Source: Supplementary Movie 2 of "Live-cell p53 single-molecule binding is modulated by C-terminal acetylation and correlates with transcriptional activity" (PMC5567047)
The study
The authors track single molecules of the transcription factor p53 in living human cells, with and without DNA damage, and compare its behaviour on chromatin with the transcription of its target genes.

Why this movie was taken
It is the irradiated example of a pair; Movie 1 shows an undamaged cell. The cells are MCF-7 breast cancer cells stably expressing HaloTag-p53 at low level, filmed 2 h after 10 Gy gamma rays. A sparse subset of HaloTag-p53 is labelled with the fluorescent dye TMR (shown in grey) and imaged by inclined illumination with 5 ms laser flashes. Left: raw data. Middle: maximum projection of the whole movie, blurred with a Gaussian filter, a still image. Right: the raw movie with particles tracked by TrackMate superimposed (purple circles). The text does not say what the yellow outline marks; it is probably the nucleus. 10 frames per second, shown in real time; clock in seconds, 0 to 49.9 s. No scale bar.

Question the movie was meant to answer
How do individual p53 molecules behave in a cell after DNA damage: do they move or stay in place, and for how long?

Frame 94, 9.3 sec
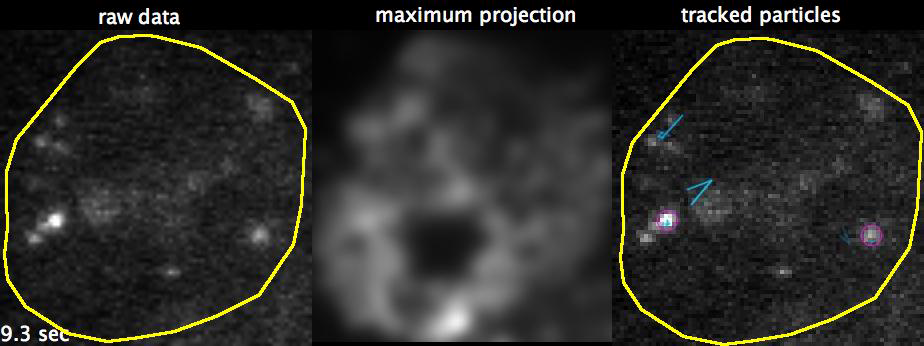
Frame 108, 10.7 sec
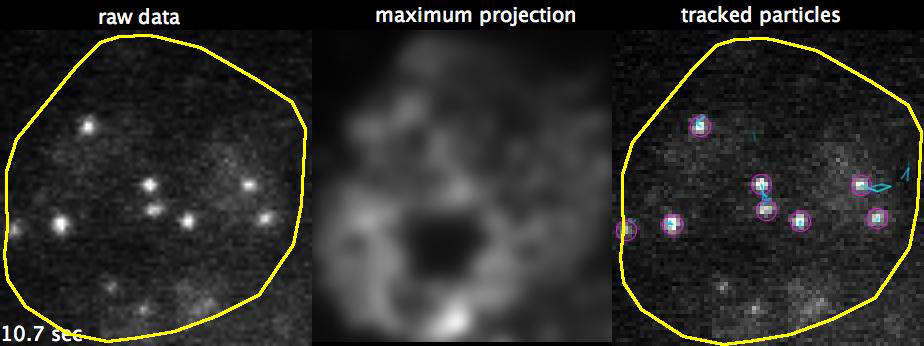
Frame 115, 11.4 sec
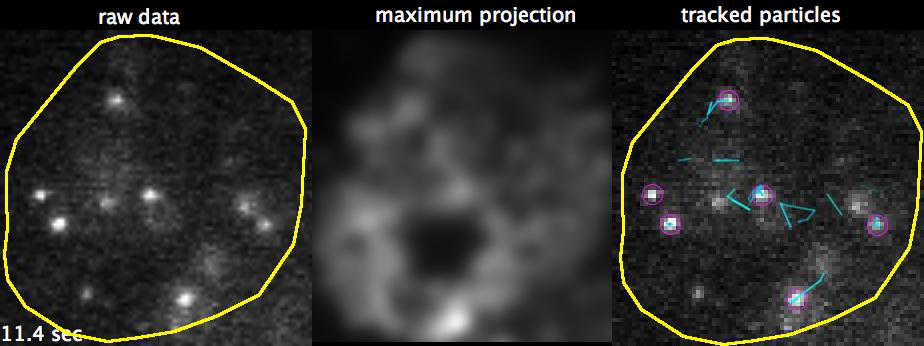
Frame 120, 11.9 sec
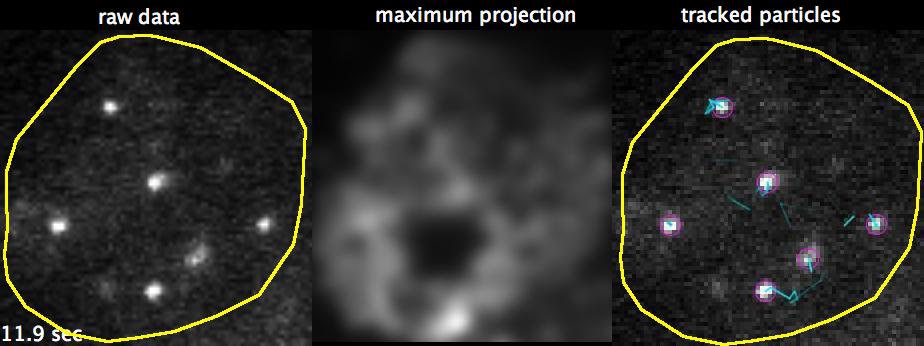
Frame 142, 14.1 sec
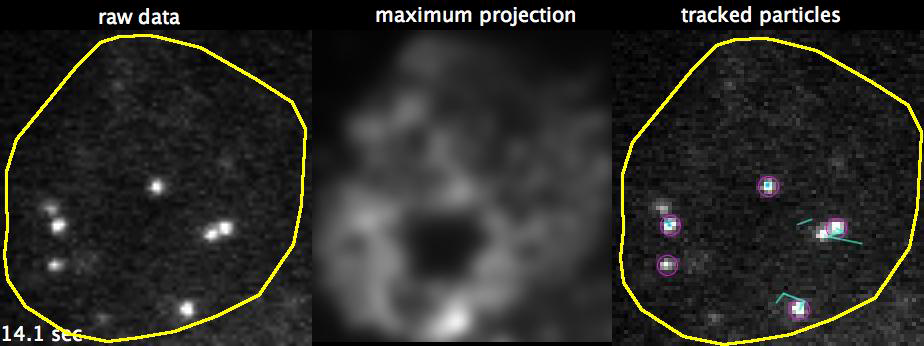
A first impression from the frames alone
P53 seems to reuse the same two or three closely spaced positions across well-separated visits. Seen: by eye on the contact sheets, p53 near this edge falls into a few recurring positions. An outer place is occupied at about 22.8, 37.3 to 39.9 and 49.9 s. A more inward one is occupied at 35.6 and 48.4 s. A third, slightly lower and nearer the edge, is occupied at about 8.5, 34.2, 42.7 and, as haze, 45.6 s. Matches look good to roughly 1 to 2% of the nuclear width. The 8.5 s and 45.6 s visits were not included in the earlier notes on this site. Both late sharp occupancies move from the inward to the outer place. Inference: p53 may be moving among fixed neighbouring binding sites, such as clustered response elements or a folded target locus, with a higher local rebinding chance. Alternatives are one locus that wanders, confinement against the nuclear edge, or a coincidence chosen after the fact.

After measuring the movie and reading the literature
P53 lingers twice at one edge patch
In one cell, labelled p53 lingered in two episodes at one small patch near the nuclear edge late in the movie, but the tests found no sign of fixed, reusable positions within the patch beyond what chance gives.

First, what could not be tested. Nuclear drift was not removed: one registration gave an implausible value and the other missed a shift I had planted. There is no locus marker, and the number of molecules is unknown. Everything below is one patch in one cell.

The reader proposed that p53 reuses two or three fixed neighbouring positions at the upper-left nuclear edge. The spots are real in the frames named. Read frame by frame, though, the late visits merge into two episodes, 33.7-43.0 s and about 44.7-49.9 s, the second faint before it sharpens. Between them local light falls to the empty level. The 8.5 and 22.8 s visits are spots on the move. Before 33.7 s, 7 of 57 localisations fall near a proposed station, and randomly placed stations would catch 6.5.

Inside the late period p53 pauses. One inner place is reoccupied once, to 58 nm. The two outer pauses differ by 230 nm, there is another pause the reader did not list, and the spot drifts through places between. Six random pauses match as well in 13-16% of trials. Of four well-followed molecules elsewhere, three shift by 6-8 px, near the 9 px station spacing, and one does not.

Several results go against a simple wandering molecule. One shift, at 37.0 s, exceeds any control step, and two spots appear then, so a hand-over or a hop is likely. Fading without broadening argues against focus as the general cause. Fourteen late frames hold two or more spots and 21 hold none. The whole-nucleus recurrence test is positive at face value (13 vs 3.4) but not for bright spots (2 vs 0.88).

Nor is the patch as unusual as it looks. It holds a bright spot in 59% of the last 163 frames; two other patches reach 55% and 54% in their own best windows. Long binding 2 h after irradiation is the paper's own pooled result.

In other movies, returns exceed chance in 2 of 5, one of them the mutant that cannot bind specific sites, though few and fragmented tracks limit this.

Fig. 1c appears to picture this cell and a streak at this edge, without analysing returns. The nearest published result is compact local sampling by p53. What remains is a single uncontrolled example of a patch occupied twice. Fixed stations, clustered response elements and local rebinding are neither shown nor excluded.

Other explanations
1. Repeated capture in one sub-micron zone (local rebinding) without fixed stations: about 20%. For: two episodes in the same patch, light at the empty level between them, the one-frame shift at f370-371. Against: patch picked after the fact, n = 1 cell, only one return, ordinary occupancy in the first 34 s, bright occupancy close to other patches (59% vs 55%), no locus marker.

2. Fixed neighbouring stations (the reader's): about 7%. For: one inner repeat to 1.6 px. Against: outer plateaus 6.4 px apart, an unlisted place, chance match 13-16%, no early memory. Uncorrected drift of several px could hide or mimic stations, so they are unsupported, not excluded.

3. Coincidence of unrelated molecules: about 10%. For: several frames with two spots, the empty interval. Against: 79% late occupancy of one patch.

4. Hot pixel, display or splice artefact: about 3%. Against: the spot moves, width is normal, no duplicated frames.

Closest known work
Nearest: PMC10575952 (passages read): p53 in living cells alternates fast diffusion with compact sampling of chromatin-dense regions, with traps of about 100-150 nm. Same: p53 staying local. Differs: many 100 fps tracks, statistics rather than one patch. What is left as new here: only an uncontrolled single-cell example of a patch occupied twice; no new principle.

PMC10954219 (passages read): bound steroid receptors and H2B switch between two low-mobility states within seconds. Same: still and mobile spells. Differs: not p53.

PMC4381973 (passages read): Sox2 enhancer clusters and modelled fast rebinding. PMC9090491 (passages read): SRF clusters, repeated binding offered as speculation. PMC4095940 (abstract passage only): P-TEFb oversamples locally. Source: PMC5567047.

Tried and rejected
1. Whole-nucleus recurrence: 13 return pairs vs 3.4 (p 0.004) goes against my reading at face value. Most are dim emitters near (140,313) and (226,163), probably fragmented tracks; with amplitude above 90 it is 2 vs 0.88 (p 0.2). One of those 2 may be the patch itself. It also shows that the method finds a repeated place ((226,163), to 0.0-2.2 px).
2. The earlier 'top 0.1% of random discs' figure: discs overlapping the patch were counted, and the window was chosen to suit it. Replaced by the comparison with other patches in their best windows.
3. Defocus as the cause of fading: largely not supported by widths.
4. Registration for drift: failed its control.
5. Gaussian-mixture BIC: shallow minimum at 4-5 components on correlated points; not used.
6. Movie 5 null (25 vs 17 observed) is drawn from already concentrated detections, so conservative. Cross-movie comparison is limited: Movies 4-7 are H1299 cells at 25 fps, and Movie 3 has marks drawn over its bound spots.

